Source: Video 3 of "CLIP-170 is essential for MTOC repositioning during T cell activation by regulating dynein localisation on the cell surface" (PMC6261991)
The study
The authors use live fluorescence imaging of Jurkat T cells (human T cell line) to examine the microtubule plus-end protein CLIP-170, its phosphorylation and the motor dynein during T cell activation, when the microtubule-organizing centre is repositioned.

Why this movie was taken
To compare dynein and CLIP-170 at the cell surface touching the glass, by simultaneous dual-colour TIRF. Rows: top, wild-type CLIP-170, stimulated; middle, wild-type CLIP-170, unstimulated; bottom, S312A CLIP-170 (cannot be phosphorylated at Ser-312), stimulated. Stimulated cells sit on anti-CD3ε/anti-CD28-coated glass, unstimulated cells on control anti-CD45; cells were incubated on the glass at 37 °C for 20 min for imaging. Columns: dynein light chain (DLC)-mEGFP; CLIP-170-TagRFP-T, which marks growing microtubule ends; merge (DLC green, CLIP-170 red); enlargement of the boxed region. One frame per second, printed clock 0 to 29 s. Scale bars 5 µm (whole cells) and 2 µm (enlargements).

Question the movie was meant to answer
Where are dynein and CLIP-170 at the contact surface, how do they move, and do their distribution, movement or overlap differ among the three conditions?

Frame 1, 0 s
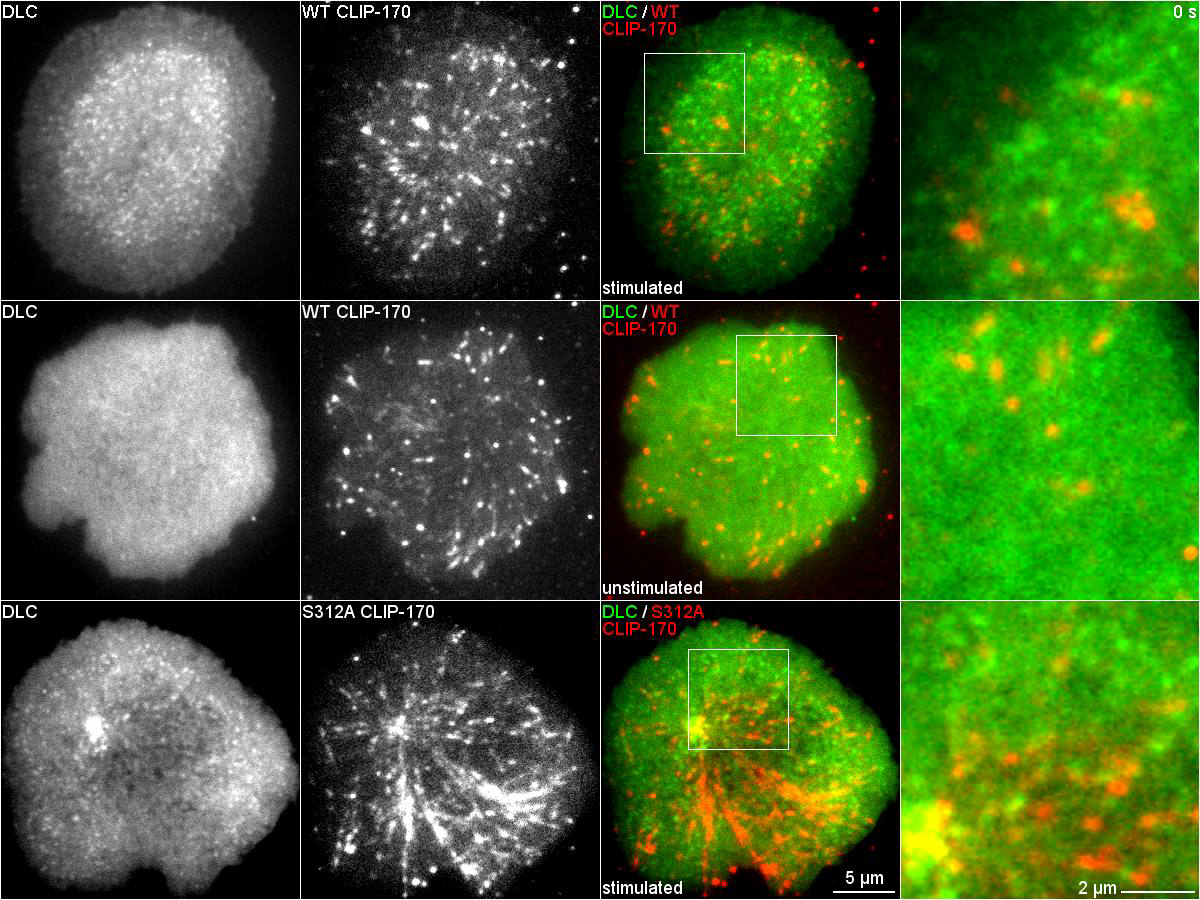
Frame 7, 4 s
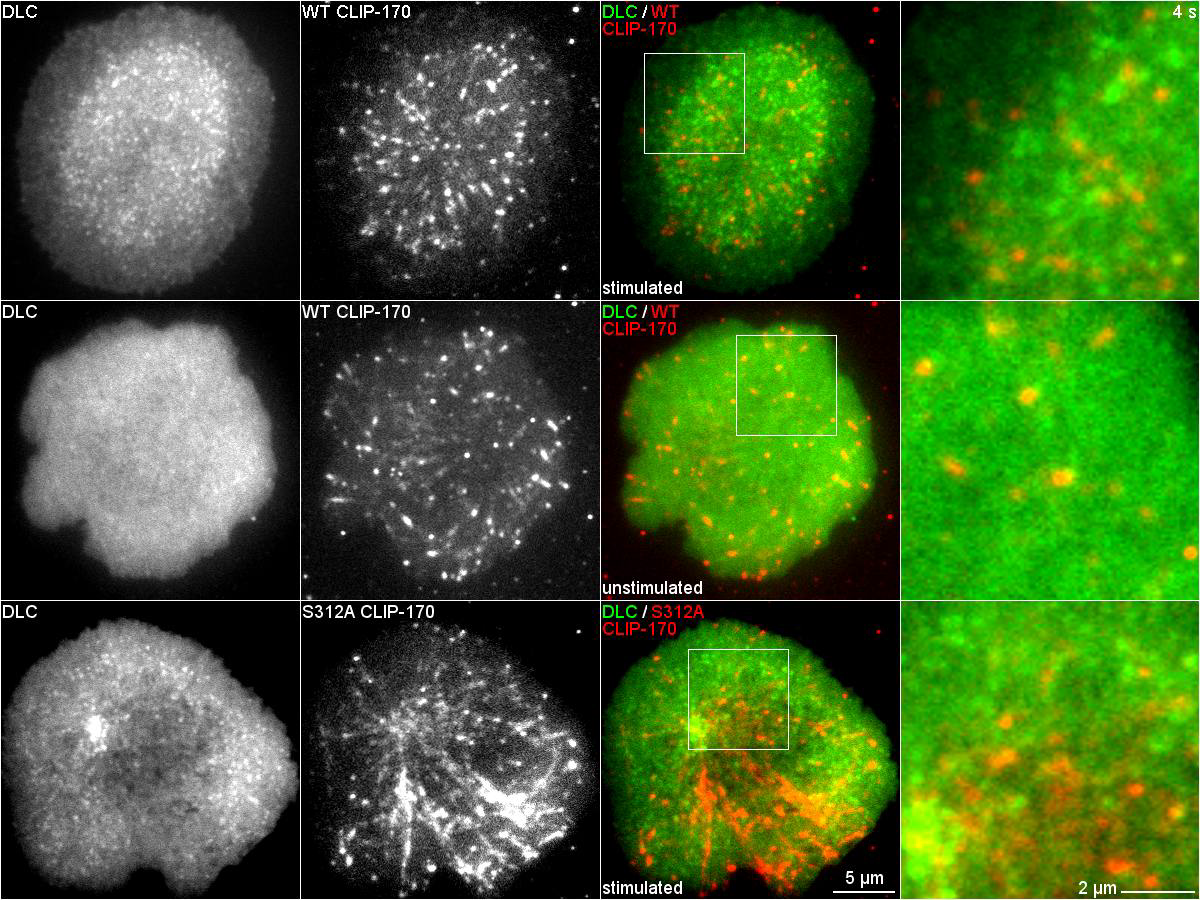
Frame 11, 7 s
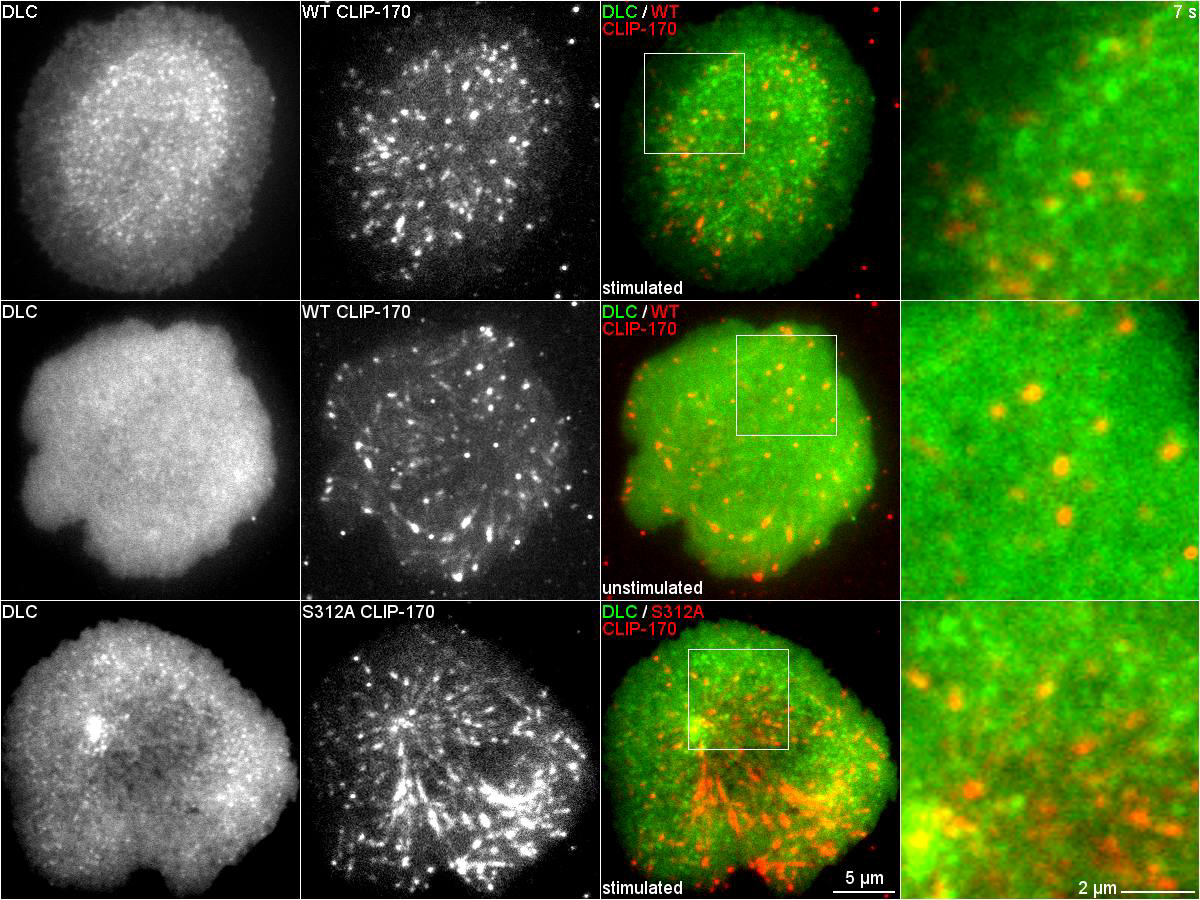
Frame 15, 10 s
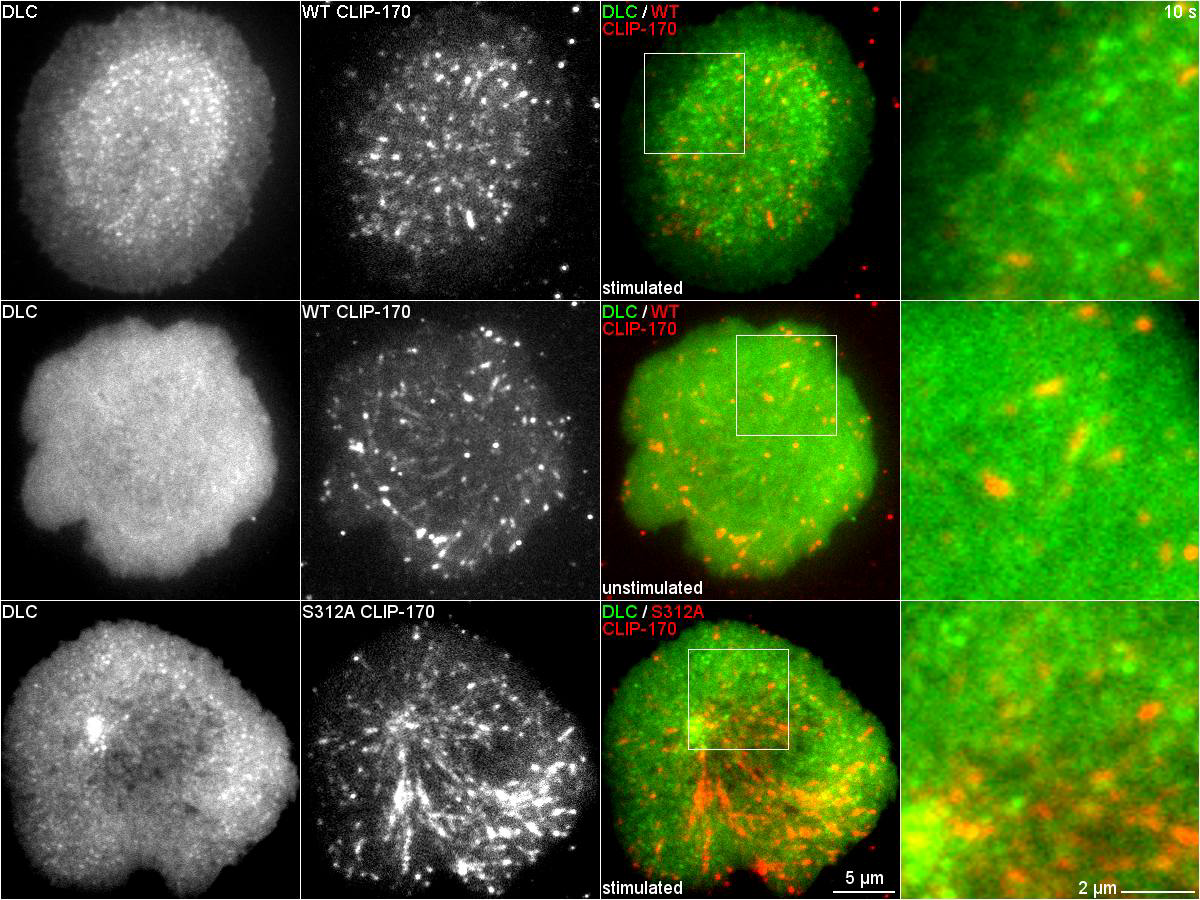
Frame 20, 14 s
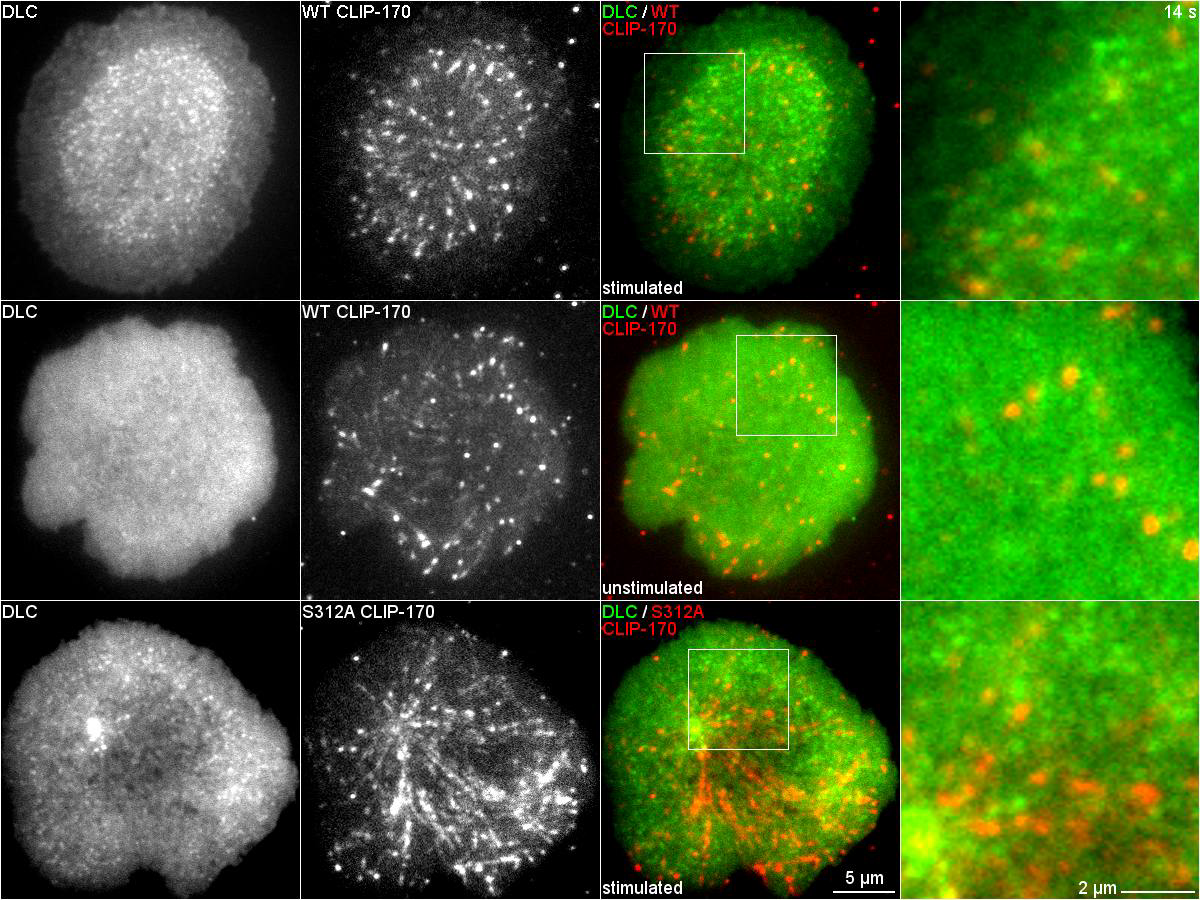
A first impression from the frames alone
The mutant, not the stimulated wild type, shows a compact DLC focus in the TIRF layer. Seen: in the S312A cell, a bright DLC focus with tracks fanning from it stays in the evanescent layer for the whole movie. The stimulated wild-type comets also radiate, from near the contact centre, but no DLC focus shows there. If S312A impairs MTOC repositioning, a focus this close to the glass is unexpected. Inference: the MTOC may dock axially in the mutant and fail only to centre laterally, or the mutant may hold dynein at the centrosome instead of at cortical puncta. The focus could also be a DLC-rich organelle or aggregate near the MTOC.

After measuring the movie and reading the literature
Dynein-chain spot where microtubules meet in one cell
In the only mutant T cell filmed with this marker, a steady bright spot of a dynein light chain sits where microtubules converge, but one of two stimulated cells without the mutant also has a bright, though broader, dynein centre, so a mutant effect is not shown.

When a T cell is stimulated its microtubule-organizing centre (MTOC) moves down to the contact surface and towards its middle. The first reader saw a compact dynein light chain (DLC) spot in the S312A cell, none in the stimulated wild-type cell, and suggested that the mutant docks its MTOC without centring it, or holds dynein at the centrosome.

Three tests cannot be run on these files: a centrosome marker, the MTOC depth of this cell, and a second S312A cell with DLC. The cause is therefore untested.

The spot is real. It measures about 2.1 x 1.5 µm and is present in 30 of 30 distinct frames, with a core-to-surround ratio of 1.69-1.75 and most of its core clipped. CLIP-170 tracks converge 0.83, 0.12 and 0.12 µm from it in the three thirds of the movie, and comets move outward. It fluctuates differently from CLIP-170, so it is unlikely to be bleed-through. In the wild-type cell DLC at the convergence point matches its surround (0.98; at most 1.05 nearby).

A DLC hub is not unique to the mutant. One of two stimulated cells without S312A, the Video 6 cell, has one, and masked tests exclude much CD3ζ bleed-through. Against my reading, that hub is about twice as broad, half-radius 2.42 against 1.13 µm, though both are clipped. So the compact form stands at 1 of 1 S312A and 0 of 2 others. Video 4's hub is dynactin, which is not a repeat. I have lowered ordinary cell-to-cell variation to about 65%, and give retention at the centrosome about 15% as a rival.

Docking without centring is the paper's own conclusion. MTOC depth was 0.94 ± 0.31 µm in stimulated wild type (n=37), 1.15 ± 0.59 in S312A (n=25) and 2.14 ± 1.26 unstimulated (n=25); Fig. 2i gives p=0.07 between the first two, and the text says perpendicular movement needs only stimulation. An MTOC near the glass in the mutant is thus expected, contrary to the reader's premise. This cell is also a weak example of failed centring: by my approximate fit the spot lies at 0.43-0.46 of the elliptical radius, inside the 0.5 boundary of Fig. S2.

The construct is LC8 (DYNLL1). LC8 has been reported round the T cell centrosome (PMC6608937), and it has non-dynein partners (established knowledge), so the spot need not be dynein motor.

Fig. 4c shows the spot; I found no comment on it in the passages read. What is left is whether S312A raises the centrosome-to-cortex DLC ratio, which one cell cannot show.

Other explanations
Shares of the cause of the WT/S312A difference:
1) S312A retains DLC at the centrosome at the expense of central cortex: about 15%. For: compact focus in 1 of 1 S312A and 0 of 2 others; DLC centre/periphery excluding the focus 0.90-1.08 in S312A, 1.41-1.65 in WT, 1.68-1.89 in Video 6. Against: Video 6 has both hub and central enrichment; one mutant cell.
2) This mutant cell's MTOC is unusually close to the glass: within ordinary variation (S312A depth SD 0.59 µm). That S312A as a group docks closer: about 3%, against the measured means.
3) DLC aggregate or organelle unrelated to the MTOC: about 10%. For: clustered puncta; LC8 has many non-dynein partners (established knowledge). Against: coincidence with convergence. An organelle gathered at the MTOC fits the best explanation and is not separated from the centrosome itself.
4) Bleed-through, drift or splice: under 2%.
5) Axial docking with failed centring in this cell: untested axially. Laterally the focus is 4.6-4.7 µm from the centroid but at elliptical radius 0.43-0.46, just inside the 0.5 boundary of Fig. S2. My bounding-box fit is approximate, and the paper scores boundary cases as not centred.

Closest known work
Nearest opened: PMC6608937 (Sanchez et al. 2019, passages). In mouse 5C.C7 T cells all GFP-tagged dynein light and light intermediate chains tested showed some localisation round the centrosome; LC8 was pericentrosomal but did not precede the centrosome to the stimulated membrane. Same: LC8 round the T cell centrosome. Differs: photoactivated TCR, no CLIP-170 mutant.
PMC6261991 (source, opened): same cell, and the axial/lateral split measured in 25-37 cells per condition.
PMC7817182 and PMC3714271 (not opened, abstract openings only): dynein-driven centrosome translocation in T cells; LC8-binding centrosomal protein.
Left as new: only whether S312A changes the centrosome-to-cortex DLC ratio, which one cell cannot show.

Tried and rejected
A DLC hub as mutant-only: rejected, 1 of 2 stimulated cells without S312A has one. A compact hub as mutant-only: not rejected (0 of 2), but untestable with one mutant cell. Counting the Video 4 dynactin hub as a DLC repeat: withdrawn. CD3ζ bleed-through into the Video 6 hub: a first test (r = 0.67) included label text and panel edges, so I discarded it; with those masked, r = 0.11 outside and 0.19 in the hub (shift null SD 0.025 and 0.057), green excess under 1% and about 7% of red. Comparing absolute brightness between rows: unknown display scaling; clipped area 1.27 µm2 in S312A, 3.45 in Video 6, 0.03 in WT. DoG z-scores between cells were confounded by broad DLC edges. The unstimulated convergence fit (0.44) was too weak to use. Judging MTOC height from TIRF brightness is not possible.

